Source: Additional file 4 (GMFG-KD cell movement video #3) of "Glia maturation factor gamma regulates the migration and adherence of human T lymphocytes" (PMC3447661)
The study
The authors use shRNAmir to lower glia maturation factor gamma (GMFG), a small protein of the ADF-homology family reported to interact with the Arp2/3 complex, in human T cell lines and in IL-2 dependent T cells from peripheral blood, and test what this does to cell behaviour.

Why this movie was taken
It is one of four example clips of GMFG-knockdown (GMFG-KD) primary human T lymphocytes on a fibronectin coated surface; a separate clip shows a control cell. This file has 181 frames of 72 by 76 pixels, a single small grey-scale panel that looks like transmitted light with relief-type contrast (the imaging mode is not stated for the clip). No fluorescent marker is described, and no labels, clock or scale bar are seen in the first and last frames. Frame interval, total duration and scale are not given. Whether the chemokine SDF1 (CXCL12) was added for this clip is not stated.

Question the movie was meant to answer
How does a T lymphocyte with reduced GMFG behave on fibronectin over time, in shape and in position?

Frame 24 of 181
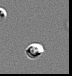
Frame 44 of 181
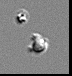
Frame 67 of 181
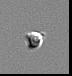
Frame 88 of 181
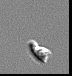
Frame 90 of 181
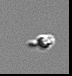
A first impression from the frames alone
Rounding may recur at a near-regular interval of roughly 13 to 18 frames. The cell is compact or rounded near frames 24, 41-42, 67, 81, 98-101, 116, 131, 149, 162, 167 and 180. Most successive gaps are about 13 to 18 frames. The exceptions are a long gap (42-67), which may hide an unnoticed event, and a short one (162-167). The notes treat each collapse as a separate failed front. Inference: a cell-intrinsic contraction cycle (cortical actomyosin or excitable actin/Rho) could end each front on a clock, whatever its adhesion. Cortical oscillations are known in weakly adherent lymphoid and other cells. The rounding frames were picked by eye and partly shaped by which frames were annotated, so regularity is a hypothesis.

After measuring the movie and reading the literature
T cell rounds repeatedly, no rhythm shown
A T cell low in the protein GMFG repeatedly spreads and rounds up while moving no more than about one cell width overall, but measuring its shape in every frame of this one clip does not show a rhythm beyond what chance gives, although a weak or uneven rhythm could have been missed.

The clock that the claim needs cannot be tested here: no frame time was found, there is no Rho or myosin reporter, no perturbation, and one cell. What can be tested is whether rounding recurs and whether it recurs evenly.

A T lymphocyte with reduced GMFG sits on fibronectin, throws out lobes and tails in changing directions, and pulls back. It ends about 20 pixels from its start, one cell diameter, after a path of about 540; the control cell moved about 213 pixels. Recurrent compaction is real: 7 of the 11 listed roundings are truly compact, while frame 180 is moderate, 67 and 81 are about average, and 149 is plainly two-lobed.

Regularity is not shown. Power at 13-18 frames in area, circularity and diameter is below that of noise with the same short memory (p 0.55-0.72). Peaks found by a fixed rule, after removing debris contacts, have gaps of 23, 20, 19, 14, 17, 15, 25 and 6 frames, not more even than noise (p 0.19). Such noise gives compact moments every 18-26 frames anyway.

Several results lean the other way. Removing debris made the gaps more even (CV 0.50 to 0.32). The listed times align to 15.7 frames at p 0.02 on one null, 0.10 on another. The body's displacement from its slow path has excess band power at p 0.02-0.06, though only in the second half and in 1 of 40 tests. One other knockdown clip had even peaks at two of three settings, but at about 21 frames, and another had a circularity correlation at lag 13 with p 0.04. The tests are also blunt: the spectrum finds a strong sinusoid, and jittered pulses of 2 SD in 78% of trials, but the gap test finds those in only about a third. A strong rhythm is excluded; a weak uneven one is not. None of the 4 other clips has excess 13-18 frame shape power.

The simplest reading is ordinary: a tethered cell makes and loses protrusions at irregular times. The source paper already describes pseudopodia that collapse and re-form from a fixed point, continuously. Its adhesion explanation is untested by these clips. Figure 3 plots tracks and distances, not shape over time. T cell shape rhythms of about 100 s are known in 3D collagen (PMC9090490). A decision would need many cells, longer recordings with a stated frame rate, and a myosin or RhoA reporter. I score it low.

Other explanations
1. Cell-intrinsic contraction clock (actomyosin or Rho): for it, 15.7-frame alignment of the listed times (p 0.02) and cleaned gap CV 0.32; against it, flat shape spectra here and in 4 of 4 other clips. Pulses of 1-1.5 SD would mostly be missed. Needed test, a reporter or ROCK inhibition, cannot be run. About 12%.
2. Swing of the body about its anchor at about 13-14 frames without matching rounding: nominal p 0.02-0.06, second half only, 1 of 40 tests. About 9%.
3. Floating debris triggers or fakes rounding: debris does alter the mask at 69, 111 and 132 and removing it changed the gap result, but frames 98, 116 and 162 are compact without contact. About 1% as a whole explanation.
4. Acquisition artefact: no repeated frames in 5 of 5 movies; periodic refocus not separately tested. About 1%.

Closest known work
PMC3447661 (source, opened): same repeated extension and collapse from a fixed point; no timing given. PMC9090490 (passages opened) is the nearest on rhythm: mouse cytotoxic T cells in 3D collagen, shape oscillation about every 100 s in the run mode; the stop mode involves centroid oscillations toward the uropod with forward or sideways extension, autocorrelated over ~250 s. Same: T cell shape cycling. Different: 3D, no knockdown, measured periodicity. At an inferred 5 s per frame, 13-18 frames would be 65-90 s. Nothing established is left as new here. Abstracts only, not opened: PMC2808253 (T cells without microtubules lose stable uropod and front, often bleb), PMC3808352 (filamin-A null neutrophils polarize but fail in uropod retraction), PMC7380942 (Rac1/Rho oscillations at the front drive protrusion and retraction). Searches for lymphoid cortical oscillations gave no closer paper.

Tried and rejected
Five shape measures and spectra against AR(1) surrogates; ACF peaks; automatic peak gaps at several settings, before and after removing debris-merge frames; an absolute extended-to-compact rule; Rayleigh scan; centroid, anchor and speed spectra; half-clip split and coherence; planted rhythms as positive controls. Also seen and set aside: area power at 3.6 frames (global p 0.07; 0.14 after cleaning), outside the claimed interval. The nominal centroid signal and S2 evenness were not accepted because they depend on half or setting and come from many tests. The first control track switched cells and was redone with hand seeds; frames 63, 64, 97 and 98 were interpolated. The first segmentation script gave no output.

